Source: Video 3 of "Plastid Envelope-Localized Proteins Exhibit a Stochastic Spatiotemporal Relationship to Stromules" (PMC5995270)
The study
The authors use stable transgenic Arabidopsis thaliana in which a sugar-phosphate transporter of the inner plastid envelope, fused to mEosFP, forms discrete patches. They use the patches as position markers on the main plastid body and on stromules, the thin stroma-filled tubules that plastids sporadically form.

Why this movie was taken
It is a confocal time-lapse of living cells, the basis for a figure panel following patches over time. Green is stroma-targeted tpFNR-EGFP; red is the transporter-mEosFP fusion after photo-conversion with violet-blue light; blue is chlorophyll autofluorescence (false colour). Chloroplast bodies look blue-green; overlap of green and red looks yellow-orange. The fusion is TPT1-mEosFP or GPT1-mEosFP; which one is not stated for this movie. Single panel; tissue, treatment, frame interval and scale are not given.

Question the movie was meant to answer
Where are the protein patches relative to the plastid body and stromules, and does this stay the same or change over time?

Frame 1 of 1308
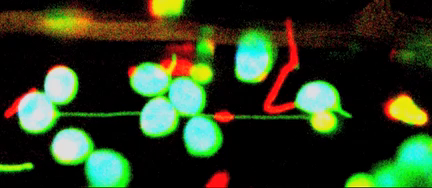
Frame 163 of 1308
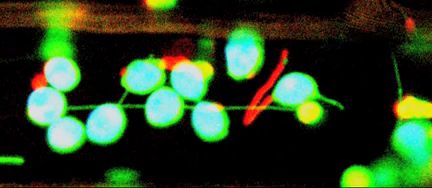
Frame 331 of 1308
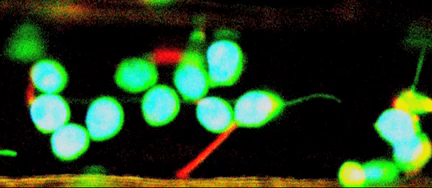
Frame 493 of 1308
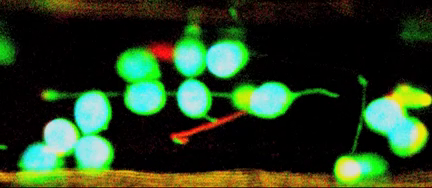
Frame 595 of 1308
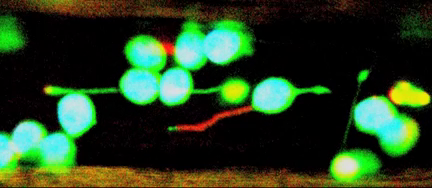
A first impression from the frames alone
Repeating zonation: stroma-rich body, transporter-rich but stroma-poor shaft, transporter-poor stroma-filled end. Seen: the upper bar lies between a dual-labelled body and a small stroma-filled end at frame 1 and again, in the same order, at 1042-1303. The far-left rod has a dual-labelled bulb at one end at 224-261. The long tubule has a transporter-rich shaft and a transporter-poor tip. At frames 1-75 and 410-447 the far-left rod also lies along a chloroplast edge and looks like a cap on it. Inference: the envelope may have repeatable domains rather than randomly placed patches, and some apparent body caps may be rods of small neighbouring plastids pressed against a chloroplast. The notes treated these sites mostly one by one.

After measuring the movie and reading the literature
Plastid protein zones show no fixed order
Of eight protein-bearing plastid extensions that could be read along their length, only one kept the proposed order of filled body, red shaft and filled end, two showed it only part of the time and five never did, so the few cases give no support for a fixed pattern.

Two tests this question needs cannot be run: zone order against shuffled patches in many z-stacks, and an envelope marker to show which plastid owns each rod. What can be done is to read the order along each visible extension.

The first reader proposed a repeating order: stroma-rich body, transporter-rich stroma-poor shaft, stroma-filled end. Of 8 patch-bearing extensions readable along their length in four movies, 1 kept it, 2 showed it part of the time and 5 never did. They were chosen by visibility, not sampled.

The upper bar is the one that kept it. At frame 1078 it is red with little green (R 239-253, G 31-49) between a chlorophyll-free dual-labelled body and a small green-yellow end; the order is the same early and late, though its end also carries transporter at frame 1. The left rod has a dual-labelled bulb at 223-262, but the free end seen at frame 1 is plain red, so it was not counted.

The long tubule changes. To frame 286 it runs body, red, green gap, red tip; between 286 and 289 the distal part is lost from view, by retraction, breakage or focus; a green tip is seen from about 391. The central stromule has green on both sides of its patch. Both Movie 1 extensions and both Movie 4 extensions end in red or orange; Movie 2 has a green end only early, possibly on another branch.

The simplest reading is the authors': patches lie at various places, and what an extension looks like depends on the stretch drawn out. They report stroma missing or only at the far end, show this tubule in Figure 3A, and conclude from large counts that placement is stochastic. Randomness is their result; I did not test it. Against this reading, 3 of 8 extensions do show the order at some time, and Figure 2G holds another plastid shaped like the upper bar, beside several with other orders. So a minor class of such small plastids is not excluded, and that form is already in print. Why green is low in red shafts is untested; Movie 4 patches keep much of it.

The left rod slides along one chloroplast at 1-148, so a neighbour's rod can look like a cap; from 223 to 484 it keeps pace with another chloroplast and ownership is open. This is one rod.

Verdict: zones seen in part, fixed order not supported, main features already in the source paper.

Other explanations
1. Fixed repeatable envelope domains. For: upper bar order kept; a like plastid in Figure 2G. Against: 7 of 8 extensions lack or lose the order. About 4%.
2. Ectopic inner-membrane proliferation that narrows or excludes stroma in patches. For: low green in red shafts, bulging patches; authors discuss proliferation and 'low stromal content'. Against: untested, not resolvable here; Movie 4 patches keep much green (G 116-180), so stroma is not always low. About 50% as a contributor; explains the shaft, not the order.
3. Low green is a display effect. For: saturation (G ~230-255), background at 0, processing stated in Methods. Against: green-only stromules stay bright (G 174-253 at frame 595, against 40-70 in the brightest part of the red shaft). Contrast real, size unknown. About 10%.
4. Overlap of unrelated plastids gives the zones by projection. For: crowding; bulb emerges beside a chloroplast. Against: bar and both ends stay together at 1042-1303. About 10% for the bar, 25% for the left rod.
5. Caps are true patches on the chloroplasts. For: steady offset from the upper chloroplast at 223-484; real body patches in Figures 1-2. Against: sliding at 1-148. About 50% for the late frames.
6. The long tubule's change of tip is breakage or focus loss, not rearrangement. For: abrupt loss between 286 and 289, with a red spot at the wall. Cannot be decided. If so, the green tip is a remnant of the gap, which still makes it no fixed end zone.

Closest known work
Nearest, PMC5995270 (source, opened): same movie and structures; stroma only at the far end, patch-free tip, and in Figure 2G the same body/red/end form; concludes stochastic. Left as new: only the explicit tally of zone order and the caution about neighbours' rods.
PMC10726010 (opened at passages): the same TPT1/GPT1-mEosFP lines as controls; patches stretch over long regions of stromules, BnCLIP1 punctae also stochastic. No three-zone order in the passages read.
PMC4719081 (opened at passages): review; over-expressed envelope fusions give patches and ectopic protrusions, inner-membrane proteins give extra membrane layers.
PMC3355811 (Breuers 2012): could not be opened; known only through the others.

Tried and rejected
Fixed zone order, tested with line profiles: 1 of 8 kept it; rejected as a general rule. Some hand-placed profiles missed and were not used (tub at 409, first try at the central stromule; redone). Rod tracking merges rod and rim at frame 1 and chloroplast peaks shift in the crowd, so offsets are approximate; frame 1 excluded. Movie 2: the tubule branches and swings at 71-141, so the red-tipped tubule at 211-351 may be another branch of the one at frame 1; if counted apart, the tally is 1 kept, 1 part-time, 1 seen only early, and 6 never, of 9. Randomisation test not run: too few structures, one plane.

